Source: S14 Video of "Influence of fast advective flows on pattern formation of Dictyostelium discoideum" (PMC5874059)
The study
The authors load starved Dictyostelium discoideum amoebae (strain AX2-214) into a microfluidic channel, let them settle on the substrate, and pump buffer over them. The flow carries the cells' secreted signal, cAMP, downstream while the cells stay attached. They ask how flow affects signalling and patterning, in experiments and simulations.

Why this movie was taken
To follow cells under flow for longer than the other movies, into later development. The imposed flow velocity is 10 mm/min. It is a single panel of original dark-field images, without the subtraction or filtering used elsewhere; there is no fluorescent marker, and contrast comes from light scattered by the cells. The channel is 2 mm wide, 50 mm long and about 0.1 mm high, seen from above. The paper's setup has flow from left to right; no arrow is visible in the two frames seen. The printed clock (h:min, time since starvation began) runs from 2:13 to 10:12, about 1 min per distinct frame. Scale bar 2 mm.

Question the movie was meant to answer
How does the distribution of cells in the channel change over time under constant flow, if at all?

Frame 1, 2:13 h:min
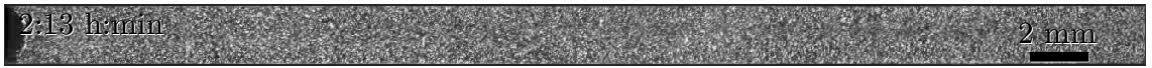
Starved Dictyostelium amoebae are here still an unpatterned lawn, early in the switch from feeding to multicellular life. Scattered light gives a fine, even speckle along the roughly 40 mm of channel in view, with no bands, streams or mounds. Its grains are about 0.1 mm across, larger than one amoeba, so they are probably small clumps or blurred groups of cells. Only the end beside the clock, probably near the inlet, has an apparently cell-free patch with a curved edge.

In other work, starvation induces the cAMP receptor cAR1, the adenylyl cyclase ACA and secreted phosphodiesterase over several hours. A cell that senses cAMP makes and releases more, then becomes temporarily refractory while phosphodiesterase clears the signal. Pulses therefore relay from cell to cell as waves, and cells crawl toward each wave's source, eventually joining into streams and mounds. Dark field can reveal waves because responding cells change shape and scatter light differently (PMC4938087).

Buffer at 10 mm/min far outpaces ordinary relay waves, which travel a few tenths of a millimetre per minute in still conditions. It should sweep cAMP and phosphodiesterase downstream, while cells nearest the inlet receive fresh buffer. The experiment asks whether attached cells can still signal and gather, and where. At 2:13 relay competence is probably still developing, though one still frame cannot exclude weak signalling.

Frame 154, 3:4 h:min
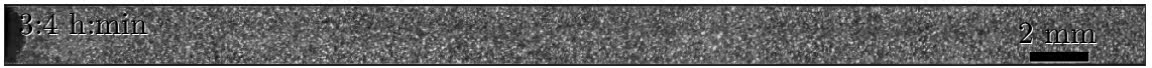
The amoebae remain a spread, attached lawn for these 51 minutes, with no bands, streams or mounds, so organised aggregation has not begun. Their adhesion withstands the flow: the speckle stays dense along the channel, and the edge of the cell-free patch keeps its position and shape. The cells are therefore neither being stripped off in bulk nor spreading noticeably into the bare area, although individual crawling is too fine to follow at this scale.

The lawn scatters about a tenth less light by 3:04, and the bright rim at the bare patch weakens. Cells may be flattening, but a small drift in illumination would look similar.

No travelling band of changed scattering crosses the lawn from one minute to the next, so the cells are not yet responding together to shared cAMP pulses. Three hours is early for strong relay in other work, so they are probably still building up cAR1 and ACA. Flow may also be removing cAMP before it reaches threshold; the silence cannot separate these explanations, nor rule out signalling too weak to change cell shape.

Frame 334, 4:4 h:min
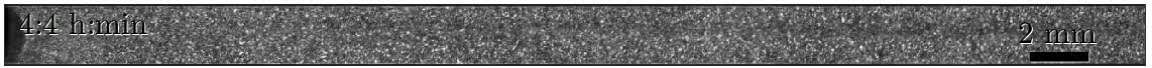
The amoebae have begun to signal together: the first clear wave of changed scattering crosses the lawn at 3:42–3:49. A band of cells turns a few per cent dimmer at the inlet end, and the dim zone moves downstream to the far end of the view in about six minutes, at roughly 5–6 mm/min. Weak, patchy dimming follows around 3:55–4:04. In other work, such dark-field bands are a surrogate for cAMP waves, because responding cells change shape together (PMC4938087).

The band moves more than ten times faster than an ordinary relay wave in still fluid. Flow is therefore probably carrying each cAMP pulse downstream while cells along the way add to it, since simple dilution would not easily keep a front visible over more than 30 mm. The inlet origin suggests that cells receiving fresh, cAMP-free buffer set the rhythm, though that is a guess.

The lawn itself remains continuous and attached at 4:04, with no lasting clusters, streams or mounds, and the boundary of the bare patch holds its shape. Relay has started before cells visibly change place: so far the waves alter their shape, not their distribution.

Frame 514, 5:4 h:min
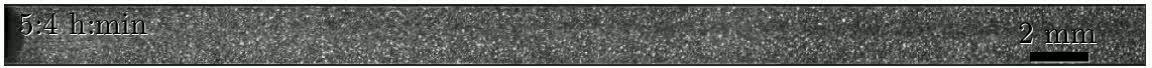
The amoebae are now signalling in regular, channel-wide waves while their lawn stays in place. Dim bands leave the inlet end first about every eight minutes, then every six to seven, and between 4:30 and 5:04 they sweep the whole visible channel in roughly four minutes. Their speed, about 10 mm/min, matches the imposed flow. The front is tongue-shaped, with cells in mid-channel responding ahead of those beside the walls, as expected if faster central buffer delivers the cAMP first.

The cells therefore did not lose their signal to washout: flow transports the pulse and neighbours renew it. The shortening interval probably reflects rising cAR1 and ACA and faster recovery from the refractory state.

Yet no streams, mounds or lasting lanes appear by 5:04. Near the inlet end, one bright grain holds its place for most of the hour while neighbouring grains fade or change shape, with no common drift. A wave about 60 mm long changes little across one amoeba and passes quickly, so it probably gives a poor directional cue along the channel. Synchronised signalling alone is not yet gathering the cells. The slight overall dimming is probably exposure.

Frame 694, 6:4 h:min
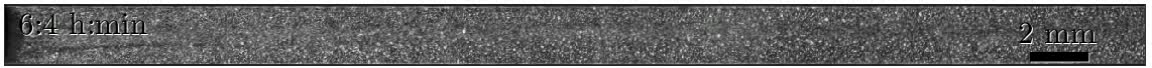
The amoebae keep relaying waves, now every five to six minutes, and near the inlet they begin to reorganise. Faint streaks appear from about 5:44; by 6:04 fine streaks and a thin darker lane lie along the channel there, while farther downstream the cells keep their grainy, even spread. A few bright grains hold their positions, so flow is not dragging the layer along.

The waves still run downstream at about 10 mm/min, but they no longer cross the channel evenly. Around 5:20–5:50, cells toward one side wall respond a minute or more before those toward the other near the inlet, so the signal spreads sideways at only about 0.3–0.5 mm/min. By 6:00 the fronts are long, oblique tongues. Sideways spread therefore resembles ordinary cell-to-cell relay, while flow stretches the wave lengthwise.

That geometry makes the steepest cAMP gradient point across the channel. Cells climbing it would crawl sideways, probably leaving thinned lanes parallel to flow and joining as early streams; in other work, cells move toward the wave source at each front (PMC10027319). Elongation by shear could also line cells up. There are still no mounds.

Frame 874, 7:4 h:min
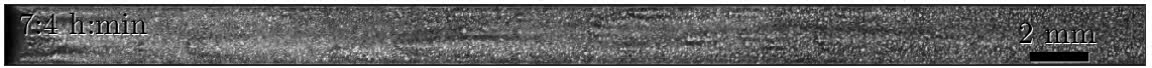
The amoebae have begun to break up the lawn in mid-channel, gathering into strands along the flow with thinned lanes between them. Lanes near the inlet changed length without advancing steadily downstream. A new set opened in mid-channel around 6:54 and multiplied by 7:04, most 1–2 mm long and 0.1–0.2 mm wide, while the far downstream cells stayed grainy and even. So reorganisation is not simply spreading from the inlet.

Signalling changes at the same time. Until about 6:45, waves still start near the inlet every five to seven minutes and run downstream, though they are narrower and weaker toward the far end. Around 6:50–7:00 shorter waves begin inside the channel, including about 16 and 22 mm from the inlet. Cells there have probably become local pacemakers, no longer driven only from upstream.

At about 10 µm/min, cells crawling to both sides could clear such a lane in roughly ten minutes. Flow probably draws cAMP from local groups into long plumes, leaving sideways gradients that pull neighbours into strands; in other work, adhesion proteins made at this age hold streaming cells together. Shear is an unlikely sculptor: the stated speed and channel height imply roughly 0.1 dyn/cm², far below the 17 dyn/cm² at which detachment was noted elsewhere (PMC8415421). Mounds have not formed.

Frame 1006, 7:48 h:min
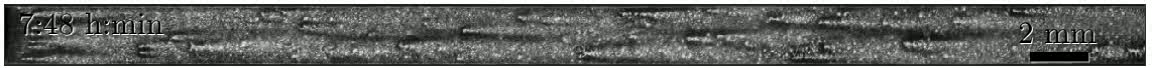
The amoebae now split into local signalling territories as strands form along most of the channel. Short wave trains start at several places instead of only at the inlet, repeat about every six to seven minutes and run downstream at roughly 3–7 mm/min. Several start points, about 16, 22 and 24 mm from the inlet, are where compact bright clumps sharpen at the upstream ends of strands. Those clumps are probably pacemakers, each signalling to the cells in its own plume.

Between 7:04 and 7:16, the edge of one dim zone in the inlet third creeps upstream at about 0.35 mm/min and stops about 11 mm from the inlet. That is far faster than crawling but close to ordinary relay, so signalling can also spread against the flow, from cell to cell, in the slow layer beside the substrate.

New lanes open between 7:11 and 7:26, then deepen and lengthen to about 2–4 mm, and the downstream end joins in, so the cells there were later, not unresponsive. Anchored tips argue against patches being dragged along. At 10 µm/min cells could travel only about 0.4 mm in this interval, so sideways gathering into adjacent strands is likelier than emptying lanes lengthwise. No rounded mounds appear.

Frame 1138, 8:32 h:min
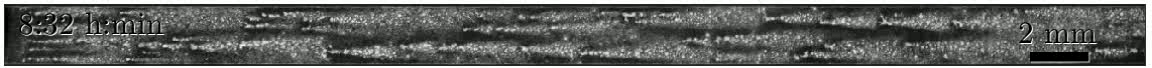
The amoebae are consolidating their strands into comet-shaped aggregates: a compact head faces upstream, and a grainier tail of cells broadens downstream. Heads brighten as thinned ground deepens beside them and, for several, just upstream.

The heads hold their places. Near one side wall in the inlet third, a row lengthens upstream by about 0.4 mm after 8:03, but its old tip stays put and new bright grains appear ahead of it. Nearby cells are therefore probably condensing in place, instead of a clump travelling against the flow. Probably cells in each head's cAMP plume also crawl toward their source and pack in behind it, while cell adhesion keeps the stream together.

Local wave trains are still detectable downstream of heads until about 8:00, then lose coherence; only occasional bands cross the downstream part by 8:30. Signalling has not necessarily stopped: thinned ground and packed strands leave less even lawn in which a passing wave can be seen.

Not every gathering grows. Downstream, a 0.3 mm bar of cells beside the wall shortens into a rounded clump less than half as long within about 20 minutes, while its neighbouring lane refills. Some lanes are therefore reversible rearrangements, not simply stripped patches. Large mounds are still absent.

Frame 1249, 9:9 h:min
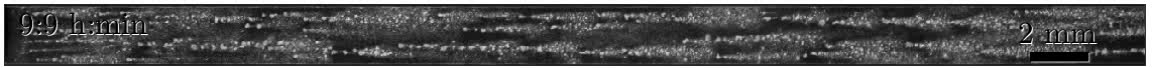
The amoebae are drawing their broad strands into narrow rows of compact clumps, so aggregation is continuing at many sites rather than toward one centre. By 9:09 several tails that were wide and grainy look like single-file beads, each roughly 0.1–0.15 mm across, with darker, wider lanes beside them. In mid-channel, the sparse cells between two strands fade gradually from 8:32 until a gap about 0.6 mm wide is nearly empty. They have probably crawled sideways into the flanking rows, though some may have washed away.

Most heads keep their positions, and a forked clump near the wall contracts without drifting downstream, so adhesion still holds against shear. In the inlet third, a row becomes distinct about 1 mm farther upstream by 8:50. That is too fast for crawling, so local cells probably condensed there.

Beading may reflect streams splitting into local signalling centres; in other work, cell adhesion and secreted counting factor influence such breakup. The beads may be early mounds, but their height cannot be judged here.

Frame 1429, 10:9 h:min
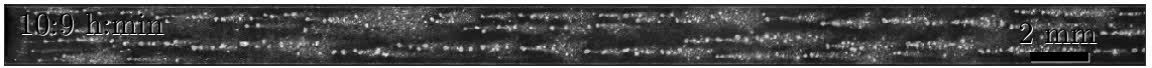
The amoebae are splitting their rows into separate compact clumps, probably small early mounds. Near the downstream end, a broad grainy strand condenses at its side by 9:29, a gap of about 0.15 mm opens beside the new clump by 9:39, and a second clump compacts just upstream by 9:49. Both then round up and hold position. A neighbouring row becomes beads roughly 0.2–0.3 mm apart, while the thin cell cover between the rows fades.

Clumps forming in place argue against flow pushing cells together. Each bead probably recruits only its nearest cells, as local cAMP signalling and stronger cell adhesion override the continuous stream, although some cells between rows may have washed away.

Most rearrangement comes before about 9:50, and the row layout barely changes, so this is local compaction rather than merging. Several grainy patches remain unresolved, and no slugs or fruiting bodies are recognisable. Over eight hours, the even lawn has become many flow-aligned rows of clumps, without collecting at one end.

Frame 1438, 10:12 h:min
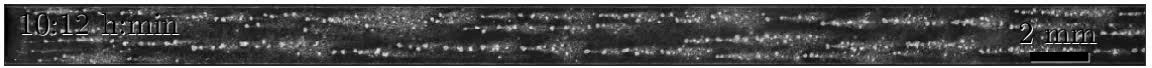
The clumps and rows do not visibly change in these last three minutes: each bead near the inlet keeps its place and outline, and the grainy patches between rows stay unresolved. Cells crawling at about 10 µm/min would cover only 30 µm, a fraction of a clump's width, so this stillness does not show that aggregation has finished. Buffer, however, travels about 30 mm in the same time, most of the visible channel, so the clumps are still firmly attached under sustained flow.

The movie therefore ends with cells redistributed locally, from an even lawn into many flow-aligned rows of small aggregates. The alignment is probably the lasting imprint of the earlier cAMP waves and of plumes drawn out by the flow, with cell adhesion holding each clump together. Shear at this speed is too gentle to be a likely cause of bulk detachment, although some cell loss cannot be excluded. The persistent grainy patches suggest that gathering is uneven along the channel, and no slugs or fruiting bodies are recognisable.

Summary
Starved Dictyostelium amoebae first signal in flow-borne waves, then turn from an even attached lawn into many flow-aligned rows of small aggregates. No waves appear from 2:13 to 3:40, while cells probably build cAMP receptors, adenylyl cyclase and phosphodiesterase. The first clear wave runs from inlet to outlet side at 3:42–3:49. Waves then repeat every six to eight minutes, later about every five, and travel at about 10 mm/min, the flow speed. Around 5:20–6:00 they become oblique tongues that spread sideways at only 0.3–0.5 mm/min, and fine lanes appear near the inlet by about 6:04. From about 6:55 shorter wave trains start inside the channel, as lanes open in mid-channel by 7:04 and reach the downstream end by 7:26. By 8:32 the strands have compact heads facing upstream and grainier tails downstream. Coherent waves fade after about 8:00. Strands narrow into beaded rows by 9:09 and split into separate clumps; the layout then changes little to 10:12.

Flow probably stretches each pulse lengthwise, so the steepest cAMP gradient lies across the channel. Neighbours crawl sideways and upstream into it, and cell adhesion holds the strands. The scattering waves are seen; cAMP itself and the crawling are inferred. The clumps are probably early mounds, since the study's bright-field movie at the same flow shows compact heads with downstream tails rounding into mounds; no slugs or fruiting bodies are recognisable here.

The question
Yes, the distribution changes, but mainly locally. The cells cover the channel almost evenly at 2:13 and 5:04, open lanes along the flow by 7:04, and occupy narrow rows separated by nearly empty ground at 9:09 and 10:12. Aggregates form along the whole visible channel, most holding position, and scattered light stays evenly shared along it. The population neither collects at one end nor drifts downstream in bulk.

The movie answers clearly that an even layer becomes flow-aligned aggregates, after hours of waves that left it in place, and only partly why. Wall shear, roughly 0.1 dyn/cm² from the stated speed and height, is far below reported detachment levels (PMC8415421), which weakens stripping as a cause. Without a cAMP readout or cell tracking, it cannot prove chemotaxis or measure how many cells washed away.

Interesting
First, signalling and gathering are separated in time. Waves run for about two hours before lasting lanes appear, and lanes come as waves turn oblique. Sideways gradients may be what finally guides cells; confidence is moderate. Tracking sparsely labelled cells during each wave would show whether they crawl across the channel.

Second, waves first start at the inlet, but from about 6:55 also at points inside the channel, several of which become strand heads. Local pacemakers may have escaped control by the inlet. The shift is clear, its cause uncertain. Imaging a cAMP FRET sensor, or triggering chosen cells optogenetically under flow, would test whether a pacemaker makes a head.

Third, rows split into beads, in one row 0.2–0.3 mm apart, by 9:09–10:09, while grainy patches persist between them. Local signalling centres, adhesion-limited stream breakup or slower-developing cells could contribute. Varying flow speed and cell density, and comparing counting-factor or adhesion mutants, would separate these ideas.

